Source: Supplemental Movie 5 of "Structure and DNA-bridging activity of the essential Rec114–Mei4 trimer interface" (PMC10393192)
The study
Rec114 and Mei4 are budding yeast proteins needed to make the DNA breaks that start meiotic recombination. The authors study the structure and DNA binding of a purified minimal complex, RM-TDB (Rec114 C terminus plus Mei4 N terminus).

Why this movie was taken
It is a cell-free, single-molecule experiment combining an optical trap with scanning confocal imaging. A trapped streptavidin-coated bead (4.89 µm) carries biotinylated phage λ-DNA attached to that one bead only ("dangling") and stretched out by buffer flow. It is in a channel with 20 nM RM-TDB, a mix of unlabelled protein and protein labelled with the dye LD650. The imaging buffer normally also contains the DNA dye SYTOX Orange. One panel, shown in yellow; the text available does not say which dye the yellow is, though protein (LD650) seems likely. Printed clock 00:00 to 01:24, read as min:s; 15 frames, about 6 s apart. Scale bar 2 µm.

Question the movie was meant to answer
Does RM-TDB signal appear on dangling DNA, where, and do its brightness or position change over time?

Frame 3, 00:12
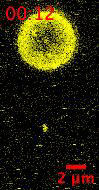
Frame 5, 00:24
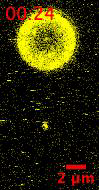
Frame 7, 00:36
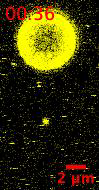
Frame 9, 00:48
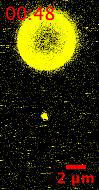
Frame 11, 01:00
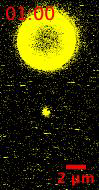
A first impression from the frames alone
Assembly comes first and retraction follows after a lag, with a slow-fast-slow time course. Seen: the focus appears by frame 2 and brightens by frame 3 with no net movement toward the bead. It then creeps about 0.1 µm per scan, moves fastest around frames 7-8, and slows by frames 13-14, about 2 µm in total. It keeps brightening while it slows. Inference: gathering protein and shortening the tether may be separable stages. Bridging might need a minimum amount of protein before it can pull against flow drag, and slow later when less slack DNA is within reach or tension near the bead is higher. A purely passive load of bound protein would not be expected to reel itself upstream. A slow decline in flow could give a similar curve, and one trace sampled every 6 s cannot fix its shape.

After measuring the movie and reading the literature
Protein spot gathers, then reels in DNA
In one recorded event, a spot of meiotic protein at the end of a flow-stretched DNA brightened for one scan without moving, then moved about 2 µm upstream, faster and later slower, but one trace sampled every 6 s cannot show that gathering and pulling are separate stages.

The tests that would settle the cause cannot be run here: there is no protein-free tether, flow log, DNA dye on this DNA, raw photon count or second isolated dangling DNA. Everything below rests on one focus in one movie.

The focus appears below the bead, where the flow-stretched end of a dangling DNA is expected. It brightens, travels about 2 µm upstream and is gone in the last frame. The first reader's description holds: no movement in one interval of twelve (frames 2-3), steps of 0.12-0.14 µm next, a fastest step of 0.32 µm, and a last step of 0.07 µm. Mean steps are 0.15, 0.25 and 0.17 µm in the early, middle and late parts. A sigmoid beats constant speed, also when end points are dropped.

It also beats a sharp lag followed by steady motion, which speaks against two clearly separate stages. The still interval is anchored on the dimmest frame, and the late slowing leans partly on one step. The focus brightens from frame 8 to 14 as it slows, but not steadily after frame 11, and most core pixels are clipped. Brightening and retraction do not correlate scan by scan.

The simplest account is growth of one protein-DNA assembly at the tip, where tension is lowest, taking in more DNA as it gathers protein. It would slow as the remaining DNA comes under more tension or runs short; that part is inference. A threshold before pulling is possible but not required.

Experimental supply could shape the curve: the bead's own loading is still changing. However, bead loading has its midpoint about 16 s before retraction does and its steps do not match, which weakens this rival. The bead drifts slightly upstream, then jumps 0.47 µm in frame 15, perhaps a flow change or moved trap. Falling flow alone is unlikely to shorten the DNA by nearly a third, by estimate.

No other movie gives a clean replicate. A Movie 2 tip also starts slowly, but it is being zipped into a tether and its DNA seems to shorten before the first bright frame.

The paper reports this event in Fig. 5I as retraction coincident with growing signal, with growth in 9 of 12 trials. I found no position-time plot or lag there. Clusters forming before measurable compaction are described for bacterial SMC, and tip-first condensation for HP1. What remains new is the shape of one trace. Raw positions for the nine events with flow logs would show whether the lag exists.

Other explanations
(1) Separable stages with a protein threshold before pulling (the reader's inference), about 15%. For: 1 motionless interval with 1.48-fold brightening; the positive signal intercept in a check. Against: smooth sigmoid fits better than a sharp lag; 1 interval of 12; intercept depends on clipped values.
(2) Curve shape set by settling flow or arriving protein acting on ordinary condensation, about 12%. For: bead brightening is fastest around frames 4-7, background rises from about 10.5 to 12.3, Methods say flow was turned on to see binding. Against: bead loading has its midpoint near 23 s (17-27 s) after frame 2, retraction at 39 s (38-40 s), and their steps do not correlate (r = -0.19, p = 0.72). A delayed effect is not excluded; flow was not logged in the files.
(3) Shortening from falling flow alone, about 5%. For: bead drifts upstream; if frame 15 were zero flow (unproven) the drift would be up to about 23% of the force. Against: tip distance from the bead falls about 31% (roughly 63 to 44 px), more than a proportional response gives. This is an estimate.
(4) Tracking or display artefact, under 3%: errors of 0.12-0.31 px against 20 px travel.

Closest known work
Nearest: PMC4725763 (passages opened), B. subtilis SMC on flow-stretched lambda DNA: clusters form before measurable compaction, brighten, and the free end moves to the tether; a lag is measured. Differs: SMC, several clusters, lag counted from protein arrival, replicated.
PMC7932698 (passages opened): HP1-alpha compaction begins at the free end and takes up upstream DNA. Differs: HP1; no such lag in the passages read.
PMC7373190 (passages opened): Cren7/Sis7d compact singly tethered lambda DNA with an intervening lag. Differs: lag follows a first compaction step; 10 µM protein.
PMC9271091 (not opened, search result): Sox2-DNA co-condensates generate force.
PMC11317135 (not opened, search result): ParB condensates concurrent with compaction.
PMC10393192 (source, opened): this event, reported as coincident.
Left as new: only the measured S-shaped path and one motionless interval for one Rec114-Mei4 focus.

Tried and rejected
Bead drift as cause: at most 1.4 px against 20 px; S-shape survives subtraction. Dependence on first or last point: sigmoid still beats a line when dropped. Constant speed: rejected. Bead loading as a clock for retraction: midpoints differ and steps do not correlate. Brightness-to-length test for a threshold: run, uninterpretable because of clipping. Scan-by-scan coupling of brightening and retraction: not found (r = -0.08). Movie 2 as replicate: confounded by zipping into a tether. Movies 1, 3, 4: no isolated dangling DNA. The automatic Movie 2 search in a check locked onto wrong features and was replaced by a check.

